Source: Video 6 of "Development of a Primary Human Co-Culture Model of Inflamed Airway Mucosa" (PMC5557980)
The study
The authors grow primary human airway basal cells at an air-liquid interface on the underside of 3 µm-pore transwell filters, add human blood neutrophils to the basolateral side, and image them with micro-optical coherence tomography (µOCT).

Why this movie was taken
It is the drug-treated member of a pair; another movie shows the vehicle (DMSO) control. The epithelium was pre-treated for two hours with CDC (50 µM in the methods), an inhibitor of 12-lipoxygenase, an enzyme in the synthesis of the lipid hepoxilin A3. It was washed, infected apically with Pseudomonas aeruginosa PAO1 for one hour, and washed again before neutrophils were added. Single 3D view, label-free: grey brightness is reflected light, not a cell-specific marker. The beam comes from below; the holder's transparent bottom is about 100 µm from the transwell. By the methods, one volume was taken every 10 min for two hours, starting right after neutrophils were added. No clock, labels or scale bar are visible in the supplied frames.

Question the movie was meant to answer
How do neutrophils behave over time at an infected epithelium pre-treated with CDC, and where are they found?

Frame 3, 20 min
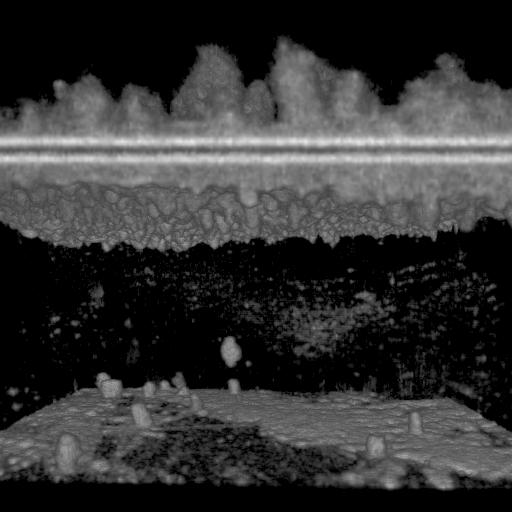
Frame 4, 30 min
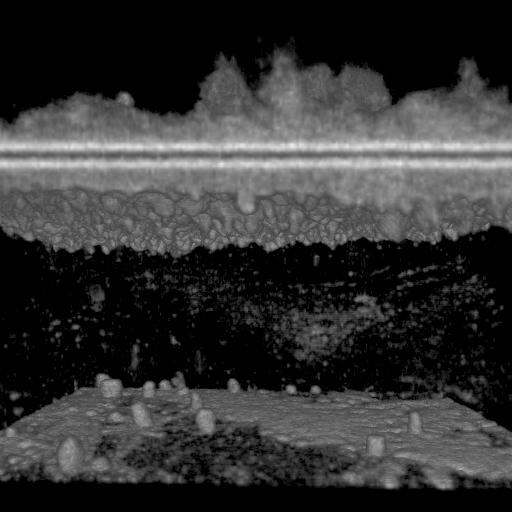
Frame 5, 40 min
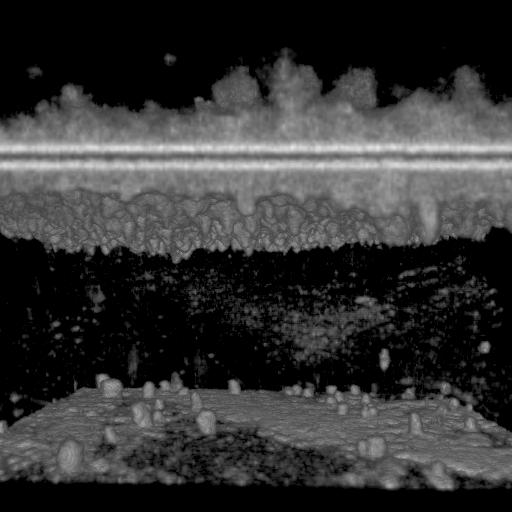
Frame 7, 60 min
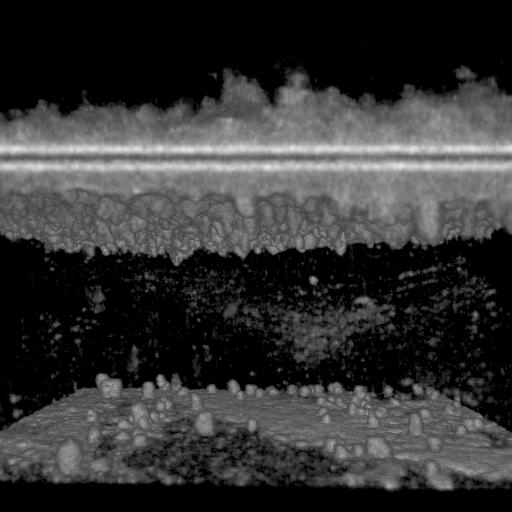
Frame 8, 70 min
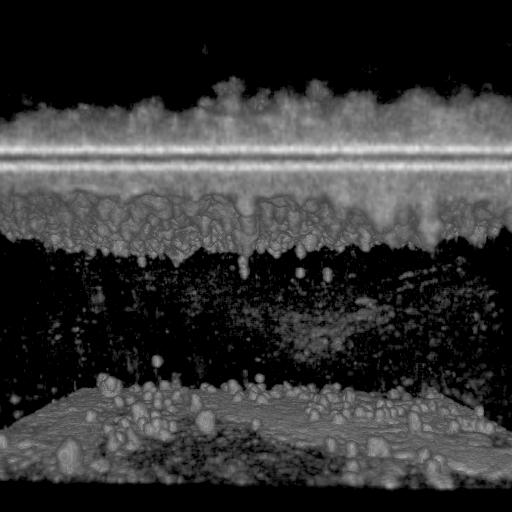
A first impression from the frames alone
A basolateral cluster shifts sideways until it sits over an epithelial bulge, then stays there for over an hour. Seen: at 20 min the large central mound is several cell widths to one side of the bulge. At 30 and 40 min its centre lies progressively closer, and from 40 to 120 min the surviving peak stays within about one to three cell widths of the bulge laterally, while other mounds flatten. The bulge is only a faint ridge at 0 min and is clear by 20 min. The chain of cell-sized bodies at 70 min hangs at the same lateral position. Inference: the clusters may not be random swarms but may be drawn to a permissive or strongly signalling patch, making a vertical migration unit of cluster, pores, epithelial patch and exit. This would tie the basolateral clustering to the exit sites, which the notes treat separately. Caveat: the oblique view gives lateral alignment only; the bulge, cluster and chain may lie at different depths.

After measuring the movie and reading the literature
Neutrophil pile and bulge probably align by chance
One pile of white blood cells behind the filter drifts and shrinks until it appears above a bump in the airway cell layer, but the pile looks to be behind the bump rather than over it, and two videos that show true slices give no sign that such piles sit over the places where cells come out.

What cannot be tested comes first: the claim needs a filter-plane map, and only one rendered view exists.

Neutrophils settling on the back of the filter gather into mounds within 20 minutes. The first reader saw one mound shift until it stood above a plug-like bulge of epithelium, and proposed that clusters are drawn to permissive patches.

The lateral shift is real, for one mound in one movie. Its peak moves from x = 211 px at 20 min to 241 px at 40 min, then stays 3-16 px from a bulge fixed at 244-249 px. Stage drift is excluded. But the bulge is already prominent at 0 min, and the mound loses most of its size as its outer edge retracts and a small neighbour vanishes. Of five mounds followed to 60 min, two moved nearer a large bulge and three moved away.

The main problem is depth. The bulge belongs to the bright cut face of the rendering. At the tracked mound that face has near-typical height in 10 of 10 frames (37-52 px), while the outline rises to 72-106 px. The same measure finds the right-hand mound in the face in 4 of 4 early frames. I infer that the tracked mound lies behind the bulge. Against this, small face bumps lie near it at 40 and 70 min, and late shading is gradual. The chain at 70 min shares the column, at unknown depth.

Apart from the tracked mound, 3 of 27 mound peaks lie within 12 px of a large bulge, against 16% of the field. Fine-scale profiles do not agree (p 0.16-0.99). Both layers are thicker on the right late on (undetrended r to 0.68, p 0.01-0.05), a broad pattern whose cause is untested.

Videos 2 and 4 are true slices, without CDC. Neither showed cluster-exit overlap at 8-30 min (r -0.31 to 0.22, best p 0.19), though clusters planted on exits were detected (p 0.02-0.035). Distances from four exits were 80, 55 and 50 px at 12, 20 and 30 min, against 77, 68 and 73 px for random points. The last two lean towards the claim, and one of four exits lay under a cluster, so a weak bias stays open. Videos 3 and 5 add no support.

The source reports basolateral clustering, then aggregate passage, without mapping register. The nearest paper, PMC5377939, describes neutrophils following each other through discrete areas.

My reading, about 75%: a real drift, and probably a line-of-sight coincidence.

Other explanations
1. Cluster drawn to and held over a permissive or signalling patch: about 10%. For: 80 min of lateral closeness, a chain in the same column, 2 of 5 mounds approaching a bulge, 1 of 4 2D exits under a cluster. Against: shading puts the mound behind the bulge in 10 of 10 frames; 3 of 5 mounds moved away; 0 of 2 slice movies gave overlap (best p 0.19). Signalling or permissiveness itself is untested: no marker for it in the movie.

2. Coalescence plus one-sided retraction with no target: probably the source of the shift itself, and compatible with the main answer. Neighbour merging is inferred from 10-min steps.

3. Broad co-thickening of both layers on the right, late in the movie: about 10% that a real regional link lies behind part of the finding. Its cause is untested and it does not single out this cluster.

4. Movement in depth seen in perspective: possible, not testable from a render.

5. Stage drift: rejected.

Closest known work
Nearest: PMC5377939 (opened; same group, T84 cells, fMLP). Neutrophils migrate in several large groups, 'seemingly to follow each other once the barrier is breached at the distinct areas', with heterogeneously distributed sites in 3D. Same: focal, grouped crossing. Differs: no CDC or infection; no alignment of basolateral mounds with a bulge in the passages read. What would be left as new is only the lateral register of mound and exit patch, which this evidence does not support.

PMC5557980 (source, opened): basolateral clustering then aggregate passage; no registration test.
PMC7406857 (opened; RSV airway epithelium): adherent clusters 'suggesting that the neutrophils coordinate or localise their migration'.
PMC8437435 (opened; endothelium): preferred exit sites reused by followers; different tissue and scale.
PMC9802210, PMC7372224 (abstract openings only): swarming in tissue.

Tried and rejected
Stage drift: bulge and debris do not move.
First 2D kymograph: striped by a misplaced filter row; redone.
Positive controls for the 2D test: apical 40 min against late, r 0.77 / 0.95 (p 0.035 / 0.005); basolateral layer against itself 4 min later, r 0.81-0.93; synthetic clusters placed on exits, r 0.60 / 0.72 (p 0.035 / 0.02). Tight register would have been detected, a weak one not.
Cluster-exit anticorrelation after 50 min (r to -0.43): not read as biology; optical shadowing by the apical mass or depletion could give it.
Silhouette correlation in Videos 3 and 5: no p below 0.05 at the frames printed, but depth is collapsed.
Corrected from my first draft: I had said the other right-moving mounds had no bulge nearby; the one at 349-367 px does approach the bulge at 380 px.

